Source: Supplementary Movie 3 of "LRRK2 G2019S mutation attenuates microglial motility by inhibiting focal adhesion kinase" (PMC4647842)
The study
The authors culture microglia, the macrophages of the brain, from mice carrying the G2019S-LRRK2 transgene, a Parkinson's disease mutation that raises LRRK2 kinase activity. They film how the cells respond to ADP, a purine released by damaged cells, and test the role of LRRK2 in this response.

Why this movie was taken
It tests a drug, GSK2578215A, that inhibits LRRK2 kinase. G2019S transgenic microglia were pre-incubated for 30 min with DMSO (control) or 1 µM GSK2578215A, then given ADP (100 µM). Unstained cells in transmitted light, with no fluorescent marker; ×20 objective. Images were collected over 15 min; the methods give 5 s between images for time-lapse in general, but the interval in this file is not confirmed. One field fills the frame at a time. The first and last frames show different fields, so the two conditions probably follow one another; no label says which is which or when the change occurs. No clock or scale bar is visible in these two frames.

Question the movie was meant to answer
Do the shape, edges and movement of G2019S microglia after ADP differ between DMSO and the LRRK2 kinase inhibitor?

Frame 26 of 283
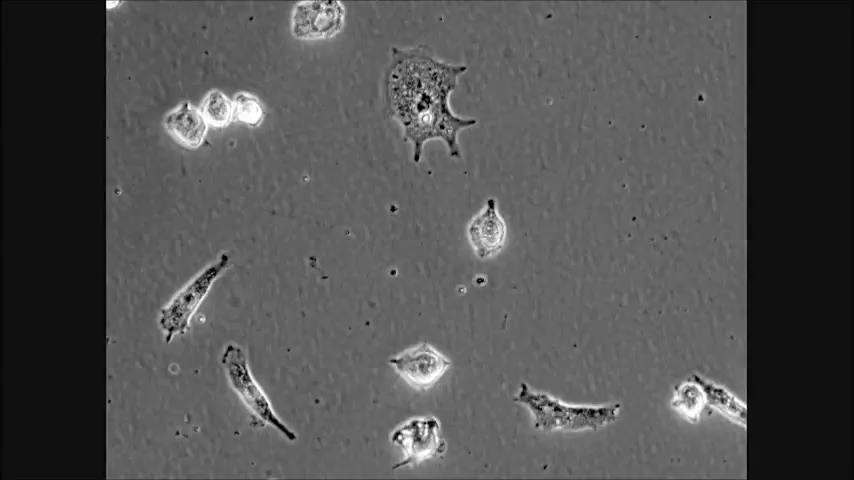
These are microglia, the brain's resident macrophages, which detect tissue damage partly through purines leaking from injured cells. The title card before this field names it as DMSO-treated, so the cells carry G2019S-LRRK2 with its kinase uninhibited and serve as the control. In cultured microglia, nucleotides acting through the Gi-coupled receptor P2Y12 induce membrane ruffles, actin polymerisation and migration, with PI3K activity needed (PMC7769883); Rac probably drives the ruffling lamellipodia. To move, a cell must also build new adhesions at its front and release old ones behind, and overactive LRRK2 could disturb either step.

At this moment the microglia are sparse and differ widely in how far they have spread. Several are compact and phase-bright, so they are thick and weakly spread, including a row of three touching cells. Others are stretched into spindles with narrow, dark-tipped ends. One large cell lies flat, its granular cytoplasm probably rich in vesicles and lysosomes; on one side its margin curves inward between pointed processes, as expected when cortical tension pulls on a membrane held at a few adhesions. No cell shows an obvious broad, fan-like ruffling front. A single frame cannot reveal motility, and it is not known whether ADP has already arrived, so this is a reference state rather than a confirmed resting one.

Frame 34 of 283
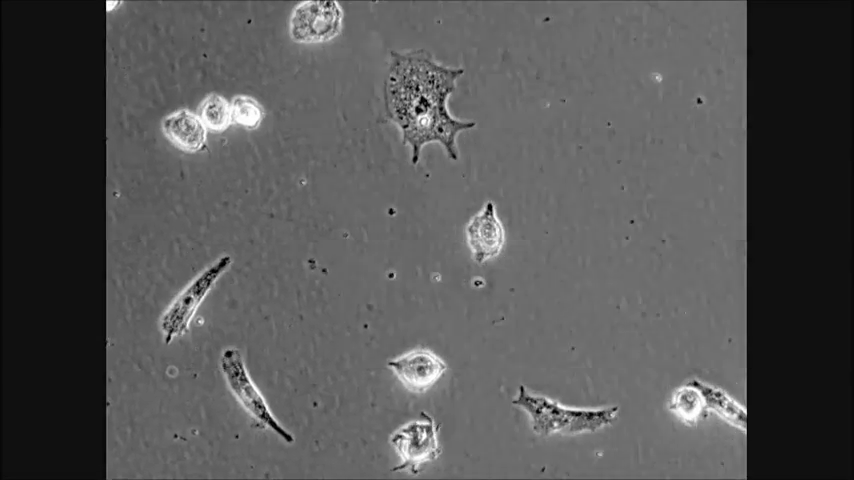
The microglia are remodelling their edges without yet going anywhere, and ADP has probably only just been added. The whole field brightens abruptly at frame 34 and many loose particles change place around then, as expected if the medium was disturbed by an addition; the cells have had no time to answer it. Cell bodies keep their spacing, and the small shift they share with the background is drift, so nothing here counts as migration.

The clearest activity is in the lowest compact cell. Its thick, dark folds change position around the rim, and by now a rod-like fold projects from its upper edge while the short process at its base persists. This is probably actin-driven ruffling: membrane is pushed out but folds back because it does not gain a lasting grip on the substrate.

Elsewhere the change is modest. The leftmost of the three touching cells loses its small upper point and rounds up, while the spindles keep their length and tips. The large flat cell keeps its pointed processes and curved margin, so its adhesions are holding. This edge activity therefore belongs to the baseline, and a shared response to ADP is not evident.

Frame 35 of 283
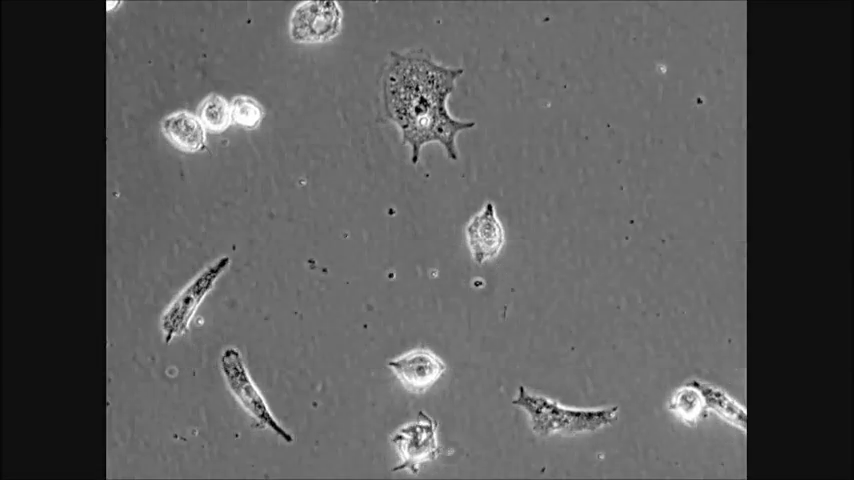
The microglia hold their positions, and the one local change worth following is at the blunt upper end of the lower spindle. There, a compact dark spot has become a dark arc along the rim, while the narrow opposite tip stays where it was. Because phase contrast darkens where the cell is thicker or denser, this is probably a small ruffle or fold spreading along that end, driven by actin, though a single frame cannot exclude a shift in focus. The end carried a similar arc at the start, so this looks like baseline turnover, and it has not advanced.

The field brightens further, so the disturbance that probably marks ADP addition is still under way. The upper spindle keeps its length and both dark tips, and the lowest compact cell still carries folds around its rim. The large flat cell keeps its processes, so its adhesions still hold. There is no coordinated ADP response yet, as expected so soon after an addition.

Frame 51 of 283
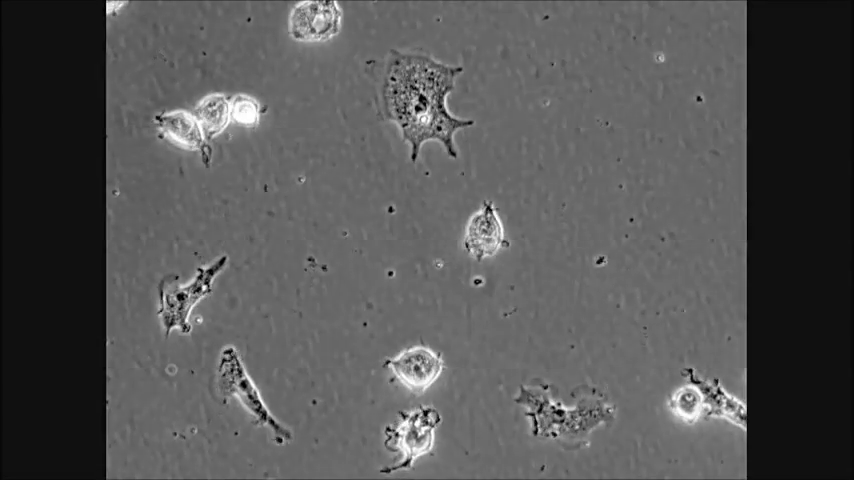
The microglia now respond together: about six frames after the likely ADP addition, most begin pushing out membrane, as expected if ADP has reached P2Y12 and switched on actin polymerisation, probably through Rac. From about frame 40, the elongated flat cell at lower right loses its smooth, taut concave margin, then spreads thin, pale sheets across it and from its lower edge, so protrusion is overcoming the tension that held that edge inward. The upper spindle broadens sideways at the same time into a pale curved lamella, whose rim already darkens into a fold by about frame 50, and the lower spindle widens at its blunt end.

The compact cells respond too, but with narrower protrusions: the leftmost of the three touching cells sends out processes, the central cell grows small side projections, and the lowest cell's folds and basal process enlarge. The large flat cell mostly holds its outline, gaining only a fine extension at its upper left.

Protrusion appears on several sides and cell bodies stay put, so this is ruffling without polarised migration. The earlier frames were therefore probably a pre-response baseline.

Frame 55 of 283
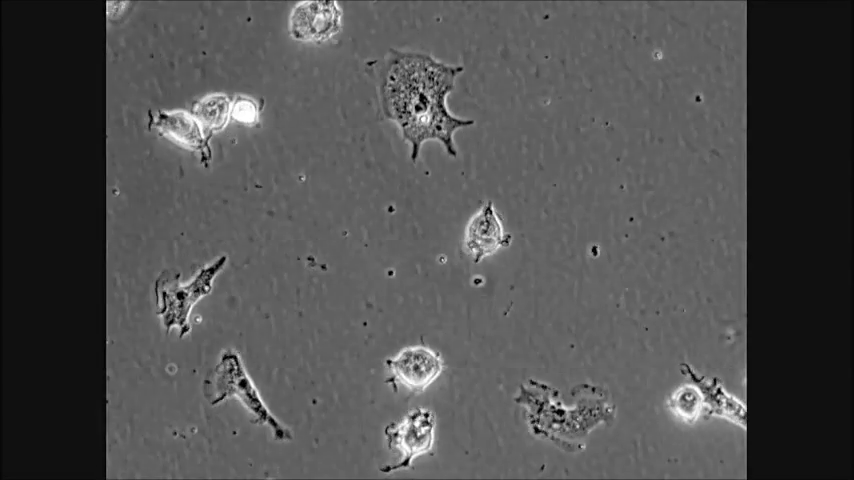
The best-spread microglia keep their new sheets, but the edges are beginning to fold, so actin is still pushing membrane that does not all grip. The lower spindle is the clear gainer: the flank beside its blunt end spreads outward into a thin fan, with dark spikes now appearing along its edge, while its narrow opposite tip stays anchored. The upper spindle does not extend further. Its lamella stays about as wide as before behind a thick, dark rim, probably membrane curling up as a ruffle. The elongated flat cell likewise gains longer dark folds along its upper margins, while its lower sheet continues to spread.

The compact cells still extend narrow processes instead. The leftmost of the three touching cells lengthens one away from its neighbours and its tip forks; the round cell above the lowest one gains a short spike. The lowest cell's upper folds shrink back, so protrusion and withdrawal run side by side.

The large flat cell barely changes; firm adhesions or weaker ADP signalling could explain that. No cell body has followed its lamella, so the spindles' one-sided protrusion is at most early polarity, not migration.

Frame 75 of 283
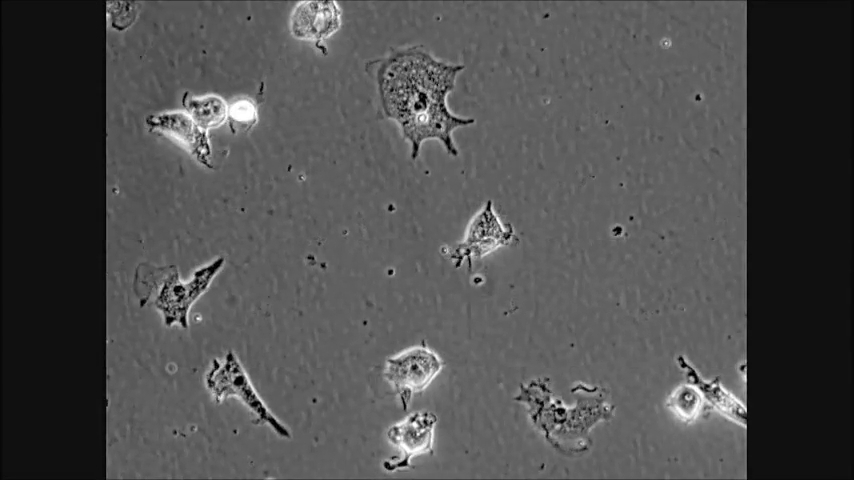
The ADP-type response is spreading to more microglia, and the cells now differ in whether their new membrane holds. The upper spindle succeeds: its thick, ruffled rim gives way to a thin, flat sheet reaching further from the body, probably because new adhesions let branched actin push outward rather than fold back. The lower spindle does the reverse, as its fan first widens, then collapses into dark folds by about frame 72, suggesting that the sheet lost its grip.

The compact cells are also flattening. The central cell becomes triangular and pushes out a ruffled, branching protrusion at its base from about frame 62, while the leftmost of the three touching cells broadens a narrow process into a wedge and dims as its body thins. The cell above the lowest one sends out a blunt process.

The large flat cell is responding after all, slowly filling a thin sheet along its upper-left margin while its pointed processes stay anchored. Cell bodies still hold position, so protrusion remains uncoupled from migration.

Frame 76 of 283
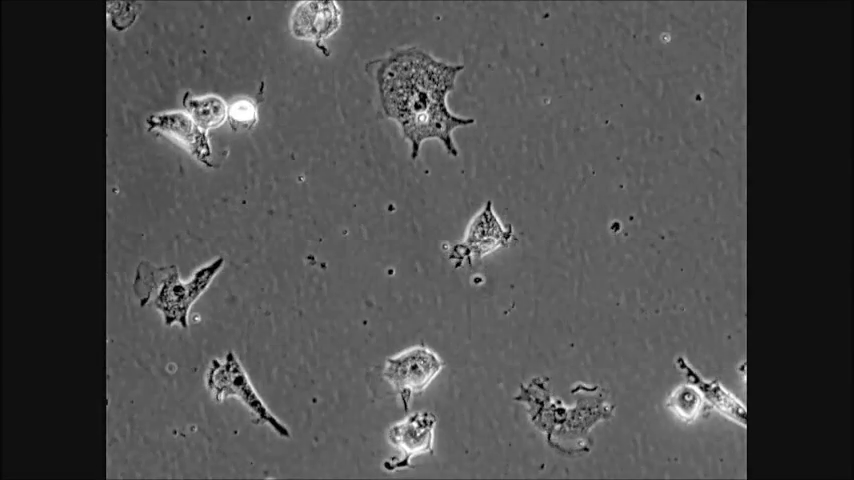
The microglia stay in the same protrusive state, with no cell body moving and only small edge changes over this single step. The upper spindle keeps its thin sheet and the large flat cell keeps both its new margin and its pointed processes, so adhesion under these fronts is at least briefly stable.

The clearest change is in the central cell, where the branched protrusion at its base draws into a more compact, rounded cluster. Its arms are probably folding back or fusing into a ruffle instead of lengthening. The leftmost of the three touching cells shows a faint veil beside its lower tip, possibly the start of a thin lamella replacing a narrow process, though one frame cannot establish that. The lower spindle's collapsed fan remains folded close to its body, so it has not regained its grip. Membrane turnover is local to each cell, and still does not pull the bodies along.

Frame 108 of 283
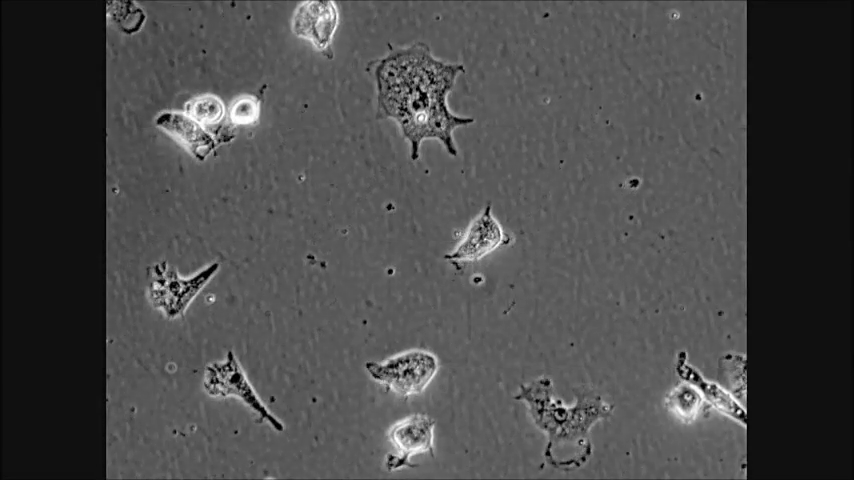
Many microglia are now losing their new membrane, so the ADP-type response looks more like transient ruffling than lasting spread, with one important exception. The upper spindle's thin sheet draws in abruptly by about frame 81, then crumples into dark folds against the body by frame 108; my earlier reading that new adhesions had secured it was premature. Weak grip or renewed contractility probably let it fold back. The elongated flat cell withdraws its upper ruffles, but its lower sheet keeps advancing as a pale tongue with dark, folded borders. Control cells can therefore hold and extend at least one front.

Protrusion is relocating as well as fading. The cell above the lowest one loses its basal spike and from about frame 84 builds a blunt process on one side, becoming teardrop-shaped. The central cell absorbs its branched cluster and tapers. The leftmost touching cell smooths into a crescent with branched processes beside its neighbours.

The large flat cell stays anchored and keeps its slowly gained margin. A neighbour pushes in from the right edge, but the other cell bodies barely move, so redirected protrusion still is not migration.

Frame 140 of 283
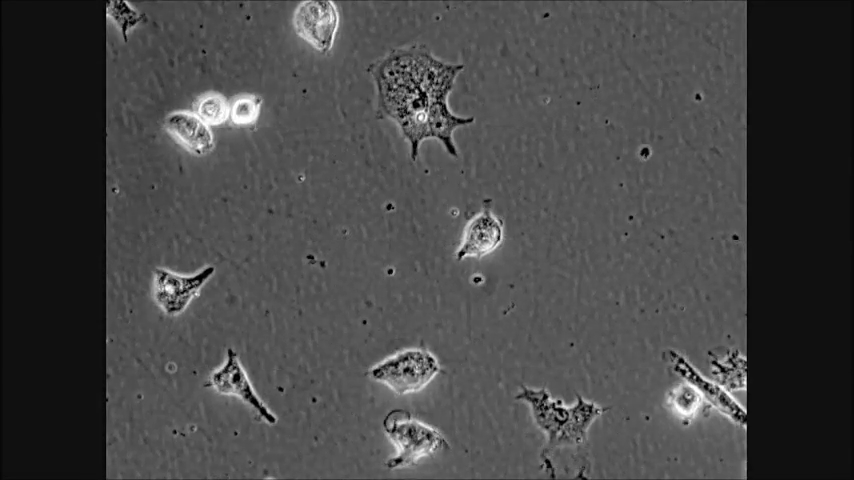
The ADP-type response is fading in many microglia, which are pulling their membrane back in and becoming compact again. The leftmost of the three touching cells folds up its branched processes by about frame 124, then becomes a smooth oval. The upper spindle absorbs its crumpled ruffles into a wedge-shaped body but keeps its narrow arm, and the lower spindle and central cell lose side projections. The cell above the lowest one shortens its blunt process to a point. Weaker P2Y12 drive, through receptor desensitisation or ADP breakdown, could let cortical tension win; unlabelled cells cannot separate these.

The decline is not uniform. The elongated flat cell keeps extending its lower tongue until the front leaves the field at about frame 128; the two dark strands then seen are most simply its folded side borders. Its other margins pull in between points and its body does not follow, so a lasting front here is not coupled to movement. The lowest cell raises a thin, dark-rimmed loop by frame 140, and a cell at the right edge bristles with short processes. The large flat cell stays anchored. Cell bodies have shifted by at most about a fifth of a cell diameter since the start, mostly through shape change, so the earlier protrusion produced little net migration.

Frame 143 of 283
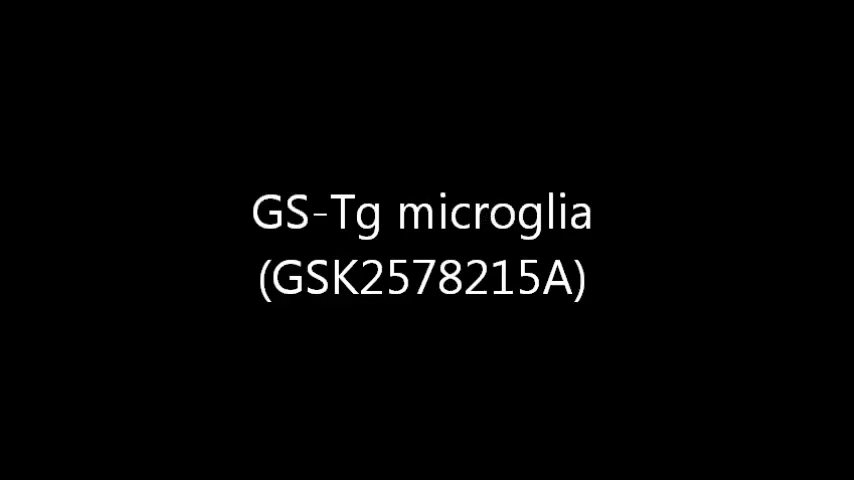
No microglia are visible at this point: a title card announces G2019S-transgenic cells treated with GSK2578215A, so the next field should show cells with LRRK2 kinase inhibited. In the DMSO field just finished, with the mutant kinase presumably still active, membrane ruffled soon after the probable arrival of ADP, but most sheets folded back and cell bodies barely moved. One cell kept extending a tongue of membrane to the end without its body following. ADP sensing and actin-driven protrusion thus seem to work, while lasting grip looks unreliable and coupling to movement weak.

If overactive LRRK2 disturbs adhesion turnover or front–rear polarity, inhibited cells should more often hold broad lamellae and perhaps move their bodies. If they also ruffle briefly in place, the limit probably lies elsewhere, such as in culture conditions or fading ADP signalling. The new field contains different cells, so their baseline before ADP must be judged first.

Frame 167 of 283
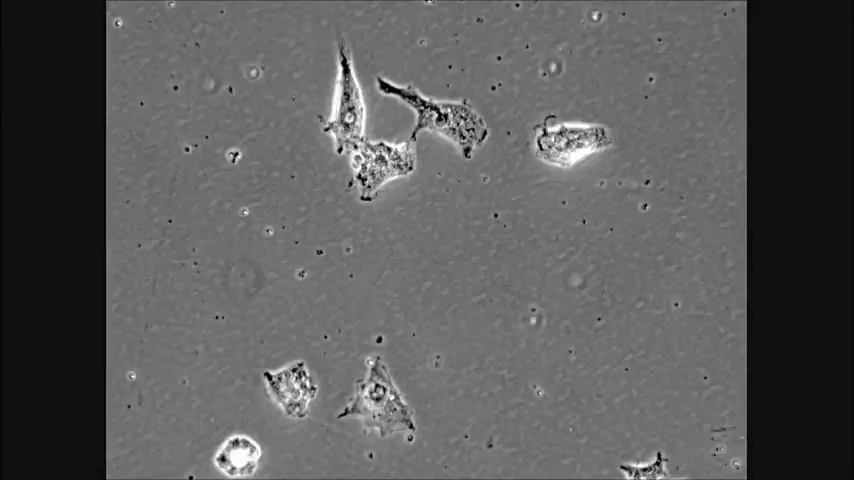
These different microglia, labelled as inhibitor-treated, are attached and polarised in shape, but none shows a broad lamella. Inhibiting LRRK2 kinase therefore probably does not by itself make these cells spread widely. It is unknown whether ADP has arrived, and one frame cannot show motility.

Two cells in the upper group extend long, tapering arms, and the polygonal cell between them touches at least one neighbour. The triangular cell below is thinnest, with its nucleus visible and nearly straight sides between pointed corners, as expected when cortical tension pulls against a few adhesions. The isolated upper cell is thicker and phase-bright, with a small curled projection that may be a ruffle, while the round bright cell at the bottom is poorly spread and could be loosely attached, dividing or dying.

This mix resembles the control cells before they responded, so the useful test is whether new sheets now persist and bodies follow them.

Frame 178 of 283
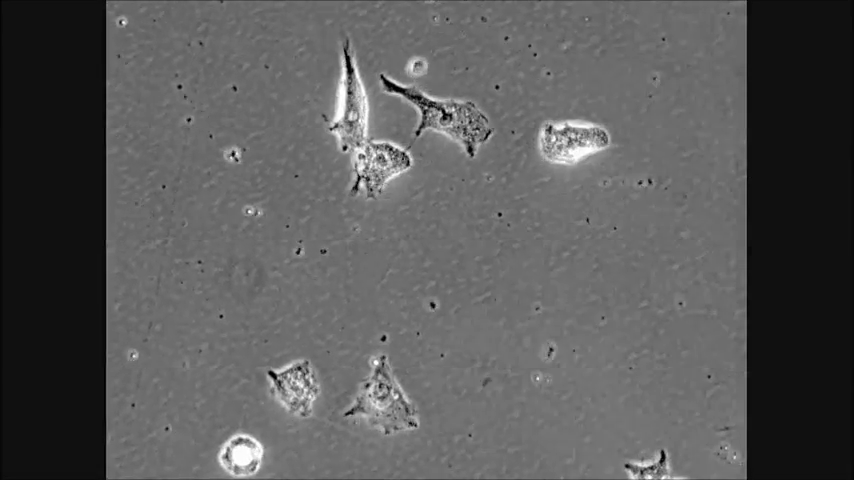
The inhibitor-treated microglia are making small, local edge changes, mostly inward, with no coordinated ADP-type protrusion yet. The polygonal cell changes most. It draws its corner away from the right-hand neighbour's short process until only a thin strand bridges the gap, probably a membrane tether or retraction fibre left where the contact was pulled out. The broad dark foot at its base also shrinks back into a few narrow processes, as expected if cortical contraction pulls the margin in while small adhesions still hold.

The isolated upper cell takes in its curled projection and smooths, which supports a transient ruffle. The two long arms and the triangular cell's pointed corners stay anchored, the round bright cell remains poorly spread, and no cell body moves relative to the others.

LRRK2 kinase inhibition has therefore not stopped edge turnover, nor triggered spreading on its own. This resembles the control before its response, so these frames may be baseline, but the time of ADP addition is unknown.

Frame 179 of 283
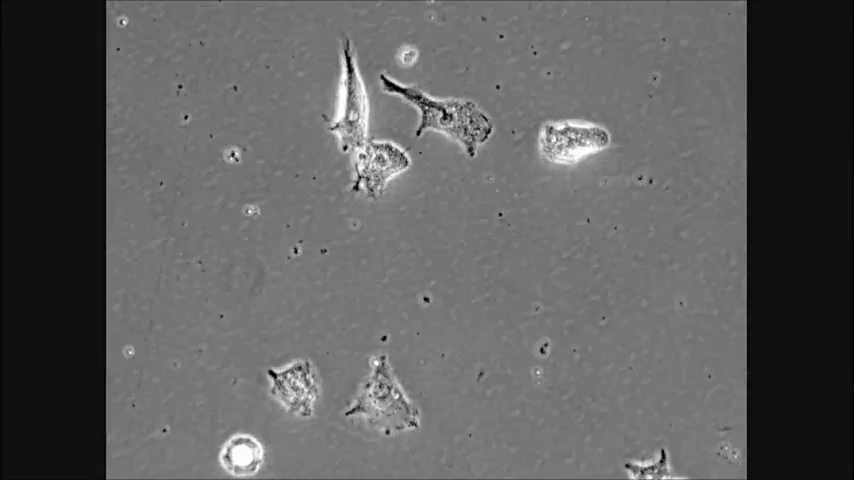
The inhibitor-treated microglia hold their shape and position over this single step, so there is still no coordinated ADP-type protrusion. The one possible change is at the gap between the polygonal cell and its right-hand neighbour, where the thin strand is no longer clear. The tether may have snapped or been drawn in, completing the separation, but the image is also smoother here and could hide so fine a strand. The long arms, the triangular cell's corners and the round bright cell are unchanged, so existing adhesions hold.

This is nevertheless probably when ADP is added. The whole field brightens abruptly, and many loose particles change place while the attached cells stay put, as happened in the control about six frames before its response. The medium is therefore probably being disturbed, though the file carries no marker for the addition, so the cells' own edges over the next frames are the better sign of when ADP reaches them.

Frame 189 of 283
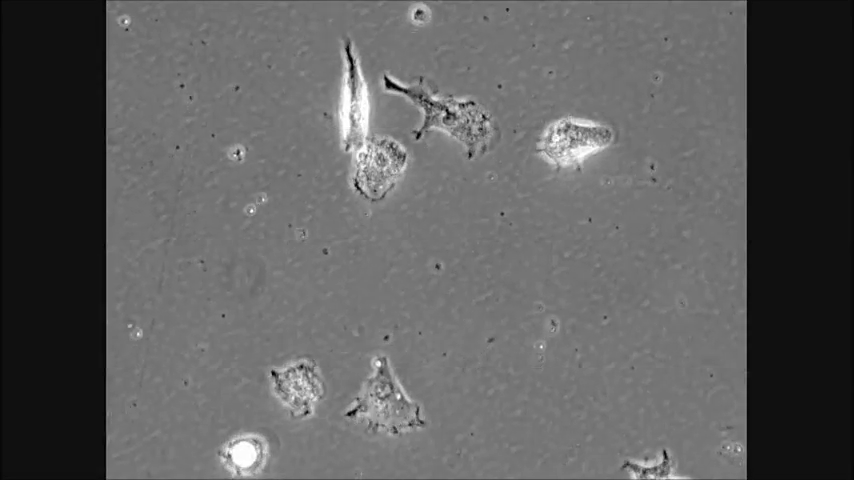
The inhibitor-treated microglia now begin a shared protrusive response about five frames after the likely ADP addition, as expected if ADP has reached P2Y12 and switched on actin assembly, probably through Rac. The frames before were therefore probably baseline, and the delay is similar to that in the controls. From about frame 184, the polygonal cell replaces the narrow processes at its base with a continuous, dark-rimmed edge, filling the gaps between its old anchor points. At about the same time, the isolated upper cell bristles with fine processes along its blunt side, and its right-armed neighbour raises small projections before growing a thin, pale veil around its broad end. The triangular cell's base becomes more ruffled. The round bright cell gains an uneven fringe and, from about frame 186, a thin pale veil on one side, so it is alive and starting to attach.

The left-armed cell goes the other way, withdrawing its side process and becoming slimmer and brighter, so probably thicker. Blocking LRRK2 kinase has evidently not prevented the response from starting. Cell bodies stay in place, and it is too early to tell whether these edges will outlast those of the controls.

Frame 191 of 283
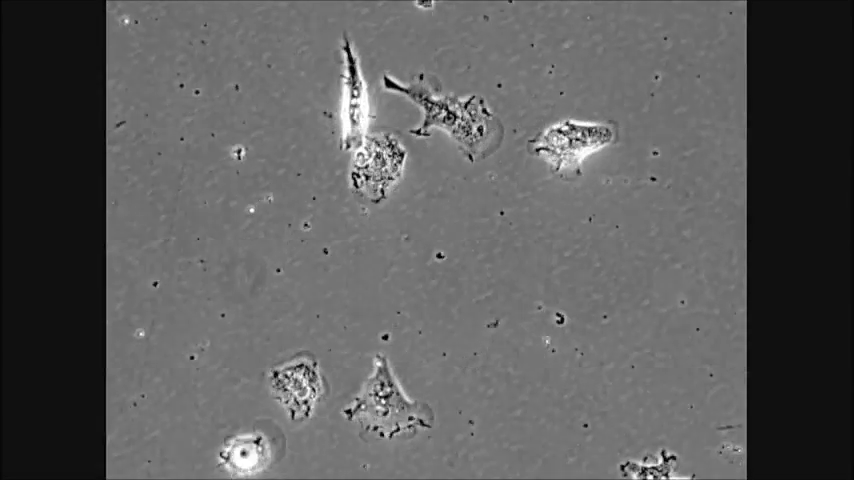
The inhibitor-treated microglia are turning scattered edge activity into thin, smooth-rimmed lamellae within two frames, as expected if Rac-driven branched actin is now pushing whole stretches of membrane. The right-armed cell's veil becomes a clear crescent around its broad end, with a smaller lobe beside its arm. The isolated upper cell spreads membrane around the fine processes on its blunt side, so a sheet is filling in between its spikes. The triangular cell pushes a rounded lobe past one basal corner, and the small cell to its left gains a thin margin. The round bright cell extends a broad sheet to one side, so it is clearly alive and can attach.

A focus shift sharpens thin edges, but several margins have also moved outward. The polygonal cell gains little, and the left-armed cell remains slender with tiny side spikes. These fronts look flatter than the controls' early ruffles, but bodies have not followed and persistence is untested.

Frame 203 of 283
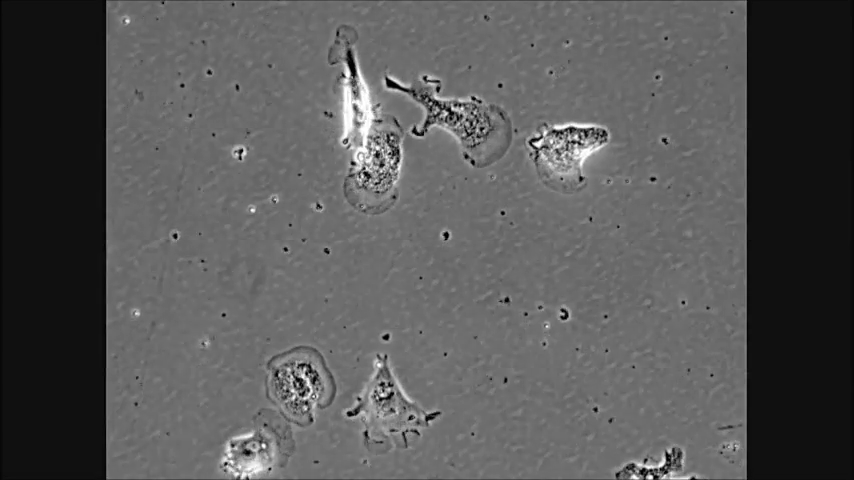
Most inhibitor-treated microglia are now building broad, smooth-edged lamellae, as expected if branched actin pushes a whole stretch of membrane that also grips the substrate. From about frame 193 the polygonal cell fans out at its base, then at its upper side, so it is no longer the weak responder. The right-armed cell widens and keeps its crescent, the isolated upper cell spreads a fan from its underside, and the small cell beside the triangular one becomes almost ringed by membrane. The round bright cell loses nearly a third of its bright area as its sheet extends toward that neighbour, so its body is probably flattening. Even the slender left-armed cell grows a lobe beside its arm from about frame 193 and another at the tip by frame 199.

Not every sheet holds: the right-armed cell's lobe beside its arm folds into a dark hook, and the triangular cell swaps its corner lobe for small ones along its base. Compared with the controls' ruffles, these fronts are flatter and more widely shared, consistent with better adhesion when LRRK2 kinase is blocked. They have not yet outlasted the controls' best sheet, and bodies show no clear migration.

